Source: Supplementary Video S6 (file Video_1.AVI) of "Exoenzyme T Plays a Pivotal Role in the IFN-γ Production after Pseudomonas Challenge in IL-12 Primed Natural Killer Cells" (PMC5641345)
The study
The authors infect human NK cells, the human NK cell line NK92 and mice with P. aeruginosa, wild-type or lacking parts of the type III secretion system, and test how the bacteria affect production of the cytokine IFN-γ.

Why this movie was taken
It is a live look at bacteria and NK cells together, in the part of the study on how the bacteria act on the cells. NK92 cells were stained with an antibody against the receptor NCR2 (NKp44; red), fixed to glass coverslips with a cyanoacrylate adhesive, and infected with wild-type P. aeruginosa expressing GFP (green) immediately before imaging. Live confocal microscopy, 60× objective, 5× zoom; the legend describes a projection of 9 z steps of 2 µm, with no other processing. Stacks were taken every 30 s according to the methods; the file has 31 frames and no printed clock. Single panel, scale bar 5 µm.

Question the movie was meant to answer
Where are the bacteria relative to the NK cells just after infection, and how do the two behave over time?

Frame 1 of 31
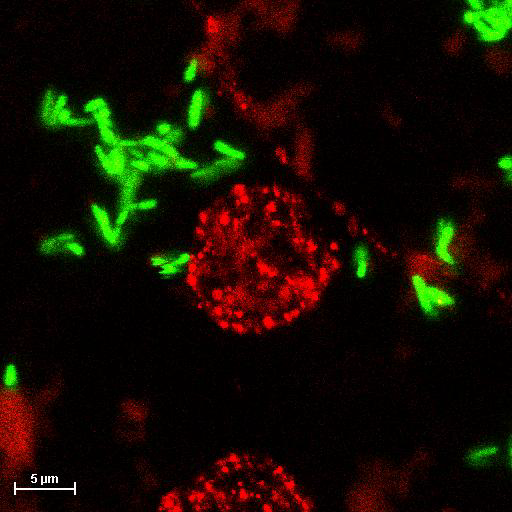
NK92 cells, a human natural killer line, meet live *Pseudomonas aeruginosa* here at the start of infection. NK cells survey other cells with surface receptors such as NCR2, an activating receptor, and respond by releasing cytotoxic granules and IFN-γ. The bacterium carries a type III secretion system, a needle that, as known from other work, injects effector proteins into host cells it touches and can disrupt their actin and signalling. Contact matters to both sides: in other work a different human NK line killed only the *P. aeruginosa* it bound (PMC8903247). The movie asks whether contact forms and what follows.

At this moment most bacteria are outside the central NK cell. The GFP-expressing rods, about 2–3 µm long, lie singly or in a branching aggregate beside it, while one small group abuts its edge and a single rod sits about 1 µm off the opposite side. Because the z planes are projected together, this apposition does not prove attachment. The NK cell is nearly round, about 12 µm across, with a shallow notch and a blunt bulge on its far side, and NCR2 lies in puncta over its surface and rim; the antibody itself may have cross-linked the receptor into these clusters, so they need not signal activation. No small rounded bleb or internal bacterium is obvious. NCR2 staining beyond the cell probably marks membrane fragments, trails or out-of-focus neighbours. The adhesive may limit NK cell crawling, so bacterial movement could dominate any encounter.

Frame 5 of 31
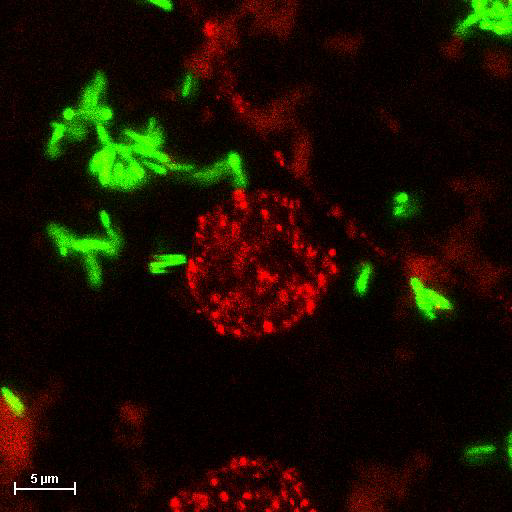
The bacteria are doing the moving, and one has now swung into apparent contact with the NK cell. Over about 2 minutes, the rod at the tip of the aggregate's arm pivots around its far end until its other pole meets an NCR2 punctum on the NK cell's margin. The cell itself stays round and in place, so it neither crawls nor visibly reaches for the bacterium.

The small group on the cell's flank keeps returning to the same spot despite changing angle and briefly breaking into arcs, as expected if rods swing during the scan. This strengthens the case for tethering, probably by a pole, although the projection still cannot prove it. In other work, *P. aeruginosa* attaches through its flagellum and type IV pili; here flagellar activity, pilus pulling or Brownian motion could drive the swinging.

The aggregate also loosens and regroups, with its lower branch separating, so its links are flexible. Too little time has passed for growth to explain this. The NK cell shows no blebbing or clear NCR2 redistribution toward the bacteria.

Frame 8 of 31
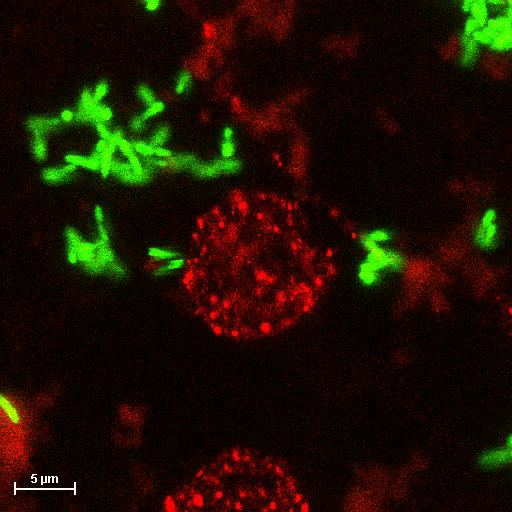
The bacteria are probing the NK cell, and not every encounter lasts. The rod that reached its margin from the aggregate's arm swings away again within about 30 s, so that contact was transient rather than stable adhesion. The flank group behaves differently: its rods converge at the NK cell's edge while their outer ends splay and sweep, which further supports pole-first tethering, although they could be anchored to the glass or a membrane fragment just beside the cell.

On the opposite side, the single rod comes to within about 0.3 µm of the NK cell's blunt bulge at about 2.5 min, close enough to be an apparent contact. Thirty seconds later the rods that had been resting by an NCR2-stained patch have left it, and a cluster appears less than 1 µm from the bulge, apparently taking in the single rod, before drawing off to about 1.6 µm. A jump of roughly 5 µm within one 30 s interval fits detachment followed by swimming or drift, but the rods' identity cannot be tracked across it.

The main aggregate opens into branching strands that pivot about shared points, consistent with loose cell-to-cell links. The NK cell remains nearly round and stationary, with no visible receptor recruitment or damage.

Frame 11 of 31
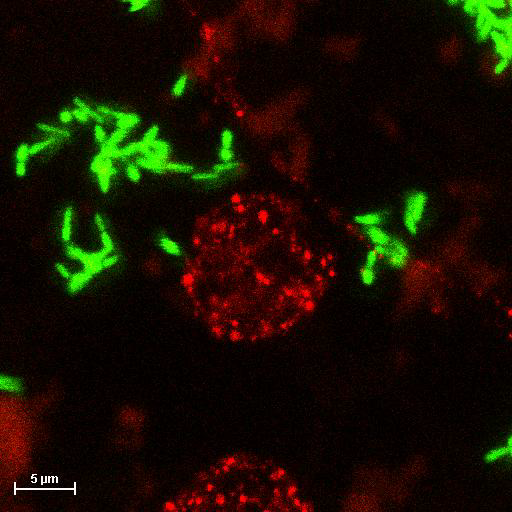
The bacteria keep exchanging partners while the NK cell stays passive. On the far side, a small group of rods approaches the cluster beside the NK cell, covering roughly 6 µm in 90 s through visible intermediate positions. This is far slower than free swimming in other work, so drift, hindered swimming or surface motility is more likely. The cluster gains neighbours but remains nearly 2 µm from the NK cell margin.

Near the main aggregate, rods appear between it and the separated lower branch, which then shows an extra arm; they probably transferred, though their identity is uncertain. Such flexible joints fit adhesion by pili or sticky surface material.

At the flank, the splayed outlines collapse into one short rod whose outer end has swung round while its inner end stays near the NK margin. My earlier "group" may therefore be only one or two rods caught repeatedly across the z stack. A small gap now weakens the case for direct attachment. NCR2 shows no enrichment there, and the NK cell remains round and unblebbed.

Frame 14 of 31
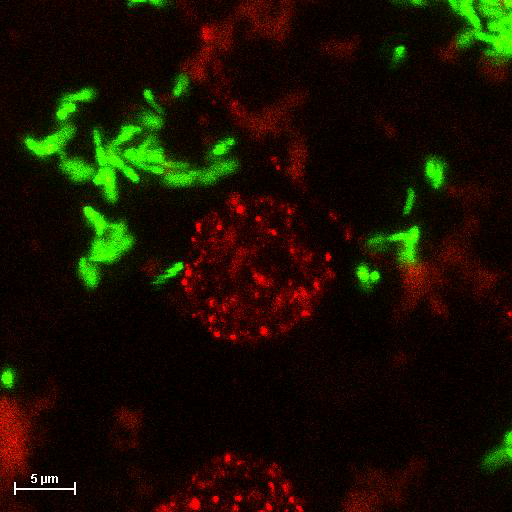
The flank bacterium regains apparent contact with the NK cell. Its outline splays again for about a minute, then resolves into a slender rod whose inner pole lies at the NCR2-stained margin while its outer end points away. The gap I used against tethering was therefore temporary. Repeated return to this site fits a flexible pole-first link, perhaps a pilus or flagellum, but anchoring to nearby glass or debris remains possible. The adjacent NCR2 puncta were there before, so they do not show recruitment.

Across the NK cell, the bacterial cluster breaks up within 30–60 s. Some rods lie farther out, while a pair stays about 2 µm from the margin, so gathering nearby did not lead to attachment.

The separated branch folds from an open fork into a compact clump, and the main aggregate's upper arch opens. Such rapid, opposite rearrangements suggest weak, movable links rather than growth. The NK cell remains round and stationary, without blebbing.

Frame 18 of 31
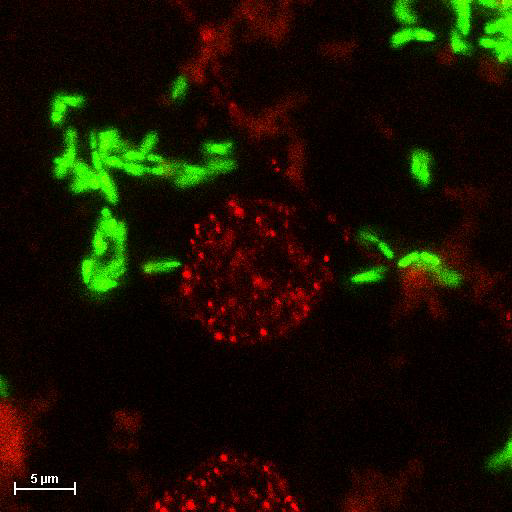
The flank bacterium now behaves more clearly like a cell held by one pole. Over about 2 minutes its inner pole stays within about 0.4 µm of one spot at the NK cell's margin, while its outer end sweeps about 2 µm. The narrow gap at the margin opens and closes, so the link is probably a flexible pilus or flagellum, with anchoring to glass not excluded. Its outer end merely swings across an NCR2-stained fragment, so that fragment is an unlikely anchor.

Among the other bacteria, the separated branch unfolds sideways, then closes into a ring whose tip nearly touches the main aggregate. An outlying V-shaped pair folds into the aggregate in the last 30 s. Across the NK cell, a pair of rods lying nearly end to end approaches to about half a micrometre at about 7 min, then no rod stays within 1 µm; some end-to-end rods may be undivided sister cells. This close approach is brief, unlike the flank bacterium's persistent position.

The NK cell remains nearly round and stationary at about 8.5 minutes, with no NCR2 recruitment, engulfment or blebbing.

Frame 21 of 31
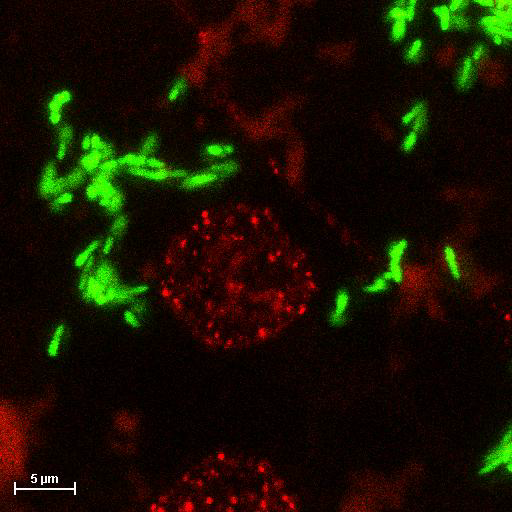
The NK cell itself now moves, so it is no longer the stationary partner described earlier. In the last minute its outline shifts about 1.2 µm toward the separated bacterial branch, its central NCR2 puncta move nearly 2 µm and its lower ones only about 0.3 µm, while the neighbouring NK cell's outline and background NCR2 patches barely move, which argues against stage drift. The puncta change their arrangement, and the notch on the far side flattens, so the cell is probably rolling or twisting about a hold near its lower side rather than sliding. No clear protrusion leads the movement; pulling by bacterial pili is possible but unproven.

The flank bacterium initially keeps its inner pole near the retained margin, then shifts the same way as the NK cell, its outer end meeting the branch. This weakens anchoring to a fixed spot on the glass. A gap of about 1 µm then opens, so the bacterium may be transferring its attachment to the branch.

Rods briefly bridge that branch and the main aggregate before the chain loosens, and a rod arrives nearby from beside another stained cell. Across the NK cell, one rod comes within a micrometre of the margin at about 9 min, then the cluster spreads out without clear contact. The NK cell shows no blebbing or NCR2 recruitment.

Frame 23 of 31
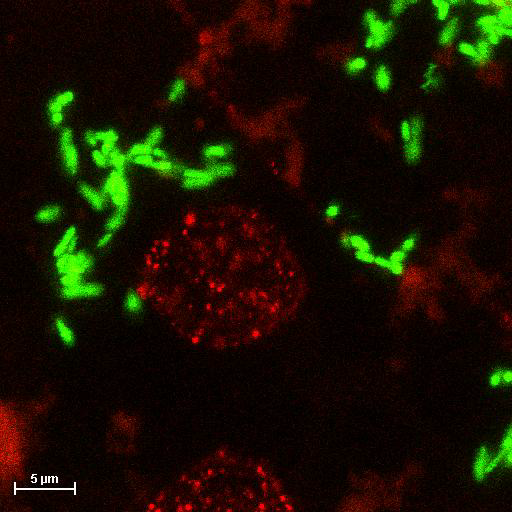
The NK cell keeps rolling in the direction it had started to move, and a bacterium is at its leading margin again. Its outline advances a little under 1 µm, while NCR2 puncta on its near and far sides and centre all move about 1.5 µm and the lower ones only about 0.5 µm, so the surface turns over a slower base instead of stretching forward. The pointed near margin is better explained by overlap: the cell has met the fixed NCR2-stained patch just outside it. The brighter NCR2 there therefore need not be a protrusion or receptor recruitment.

The flank rod cannot be distinguished for one frame; a compact bacterium then appears beside this patch, perhaps the same rod tilted end-on. The proposed transfer to the branch thus remains uncertain. The branch itself retreats nearly 4 µm at its near tip, as the chain to the main aggregate reorganizes.

Across the NK cell, the nearest rod leaves within 30 s, and others line up along a faint NCR2-stained trail, probably membrane residue, about 4 µm away. No engulfment or clear blebbing is visible.

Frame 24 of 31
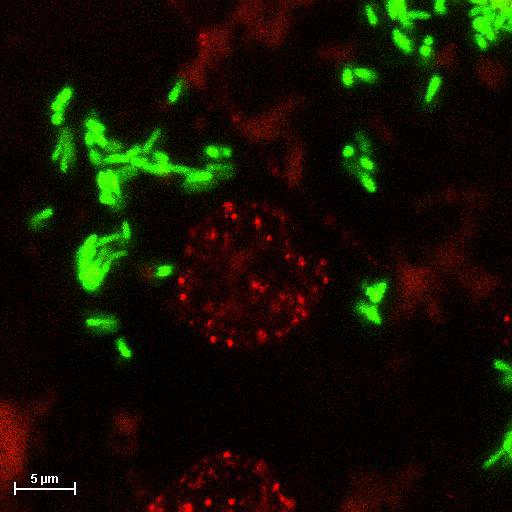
The NK cell rolls back to the pose it held before its excursion, undoing its earlier advance within 30 s. Its outline moves about 2 µm away from the bacterial branch and its central NCR2 puncta about 3 µm, while lower puncta shift only about 0.5 µm, and the puncta return almost to their earlier arrangement. The blunt bulge with a notch above it on the far side also reappears; both were there from the start and had only flattened while the cell was turned, so they are features of the cell's shape and not a new protrusion or bleb. The neighbouring NK cell's outline holds still. Such a complete return fits a cell rocking about a hold near its lower side and argues against directed crawling; what drives it is not visible.

A faint NCR2-stained patch stays behind, confirming that the earlier bright, pointed margin was mostly overlap. A compact bacterium now lies between that patch and the NK cell, about half a micrometre from the margin. If it is the flank rod, it has come back to its old site along with the cell, though attachment is not shown.

Across the cell, the bacterial chain breaks up and a clump lies about 2.5 µm away, closer partly because the NK cell moved. The branch fans open and the main aggregate's dangling chain shortens, again too fast for growth.

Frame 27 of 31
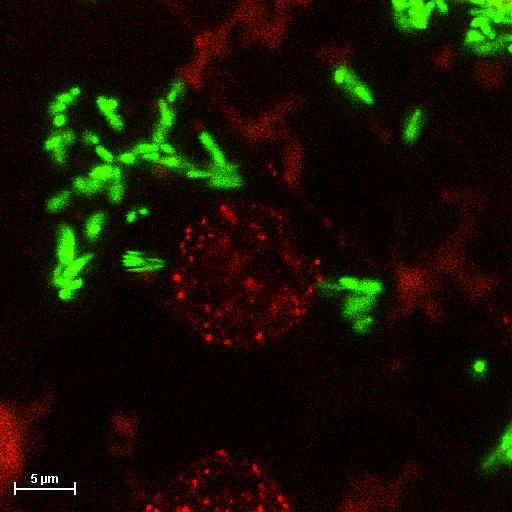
The far-side bacteria reach the NK cell again: after lying about 1.5–3 µm off, their cluster reorganizes within 30 s, and a faint rod extends from it to the blunt bulge, in apparent contact beside NCR2 puncta. The bulge was approached the same way in the first minutes, so this side is visited repeatedly but briefly. The rod's dimness suggests it is out of focus or moving, so height and attachment remain unproven.

The NK cell rocks a little over 1 µm toward the bacterial branch and then partly returns, again with its lower puncta moving least. With its notch and bulge back in place and its puncta near their early arrangement, this favours rocking on a loose hold over directed crawling. The neighbouring NK cell's puncta also rearrange slightly and reversibly while its outline stays put, so a small wobble may not be special to the cell with bacteria beside it.

The compact flank bacterium first elongates beside the NK cell, about 0.4 µm from the margin, with faint arcs to either side as if it were sweeping during the scan, like the earlier flank rod. After a minute it has gone; a dense clump appears near the branch, then a splayed rod lies within about 1 µm of the margin. Its identity is uncertain, so continuous tethering is weakened. The aggregate's chain nearly reaches the branch, then folds away, while its upper arm joins a formerly single rod. No engulfment or NCR2 recruitment is evident.

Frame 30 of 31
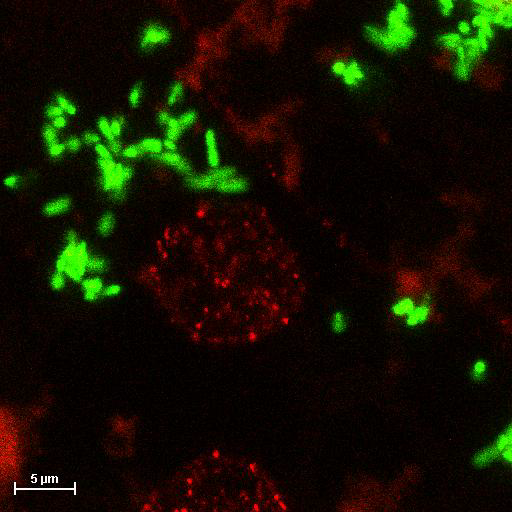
The NK cell loses its newest bacterial contact within 30 s: a gap of about 2 µm opens, roughly half because the far-side cluster draws back and half because the NK cell rocks the other way, and the cluster then breaks apart. By now one rod remains nearly 3 µm away and a pair sits by a distant NCR2-stained patch. The contact was therefore probably a brief encounter rather than stable attachment.

On the flank, the splayed rod pulls away from the NK cell, then probably merges with the separated branch as an arm that later folds down. This revives the idea of transfer to the branch, so bacterial cohesion may hold better than any link to the NK cell. The aggregate's upper arm also drops its recently joined rod.

The NK cell again shifts toward the branch. Upper and central NCR2 puncta move about 2 µm, lower ones only about 0.5 µm, suggesting rolling or twisting on a loose attachment, though shape change could contribute. Its pointed margin again overlaps the fixed NCR2-stained patch. At about 14.5 minutes, no engulfment, clear blebbing or receptor recruitment is visible.

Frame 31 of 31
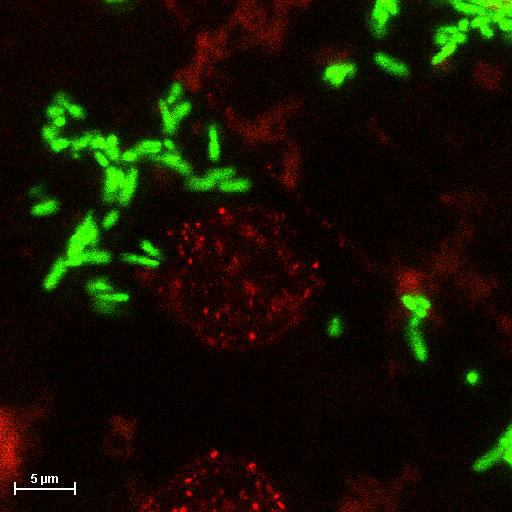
The NK cell swings back from the bacterial branch as the movie ends, about 15 minutes in. Its upper NCR2 puncta move about 1.7 µm away from the branch while several lower ones barely shift, reversing the previous uneven motion. This supports rocking or twisting about a firmer hold near its lower side rather than directed crawling. The faint NCR2-stained patch again stays behind.

Two rod outlines now occupy the flank, their inner ends beside this patch and within about 1 µm of the cell. They may have come from the reopened branch, or be one swinging rod caught twice, so bacteria return to this site without proven attachment. The main aggregate's chain closes a gap and its upper arm regains contact with the neighbouring rod; the distant pair across the NK cell also gains a rod.

Overall, the bacteria remain outside, repeatedly approaching the NK cell and regrouping with each other. No engulfment, clear blebbing or NCR2 recruitment appears, but this movie cannot report effector injection or IFN-γ.

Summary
NK92 cells sense other cells through surface receptors such as NCR2, while *P. aeruginosa*, as known from other work, needs host contact to inject type III effectors. At 0 min the bacteria lie singly or in loose aggregates outside a nearly round NK cell, with rods abutting one flank. Until about 8.5 min they do most of the moving: aggregates fold, split and exchange rods through flexible links, too fast for growth, and a flank rod pivots with its inner pole close to one spot on the NK margin.

From about 9–10 min the NK cell rocks. Its outline shifts about 2 µm and its central NCR2 puncta about 3 µm, while lower puncta barely move. At 11.5 min it returns within 30 s to almost the same surface pattern and outline as at the start, then rocks again. This suggests rolling about a loose hold more than crawling. Slow field drift, shared by stained patches (about 0.8–1.5 µm over the movie), accounts for part of its net shift of about 2 µm. Far-side bacteria seem to touch it briefly at about 2.5 and 13 min, then withdraw. At 15 min the NK cell remains without visible engulfment, clear blebbing or NCR2 recruitment toward bacteria.

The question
The movie answers this partly. Bacteria are already beside the NK cell at the start, outside its outline, and none is convincingly inside in any frame. They approach, seem to touch and leave repeatedly: one aggregate rod touches in frame 5 and leaves by frame 6; a flank rod stays at the margin through about frame 19, with one brief gap, and bacteria return to that site in frames 23–25 and 31; far-side rods come within about 0.3 µm in frames 6 and 27 and about half a micrometre in frame 15. The NK cell rocks (frames 20–31) without visibly capturing them. Proximity and bacterial dynamics are clear. True attachment is not, because projection hides height and rod identities are lost between frames. Effector injection, NK activation, bacterial killing and IFN-γ are not reported; in other work bacteria bound to a different NK line lost membrane integrity in 5–10 min (PMC8903247), but that needed a viability dye.

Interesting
1. Bacteria may hold to NCR2-stained residue better than to the NK cell. A rod stays end-on against a stained patch beyond the main aggregate throughout the movie, drifting with the patch, and the flank site lies near another faint patch. Shed membrane could be a landing surface, or both could stick to the adhesive. Confidence: high for persistence, low for cause. Test: membrane dye, cell-free adhesive and pilus or flagellum mutants.

2. NCR2 signal falls to about a quarter on both NK cells by frame 31, while bacterial GFP stays bright. Stained puncta on the cell-free trail fade too, so photobleaching or focus change is likelier than internalization or shedding, though diffuse patches fade less. Confidence: high for dimming, low for biology. Test: uninfected controls, lower light exposure and acid-stripping of surface antibody.

3. The NK cell begins rocking late and can return to its original pose, as if sprung on a hold near its lower side. The neighbouring cell's puncta also shift slightly and reversibly. The hold on the glass may loosen, or bacteria may pull the cell. Confidence: high for rocking, low for bacterial cause. Test: uninfected cells, pilus-retraction and type III mutants, and actin imaging.

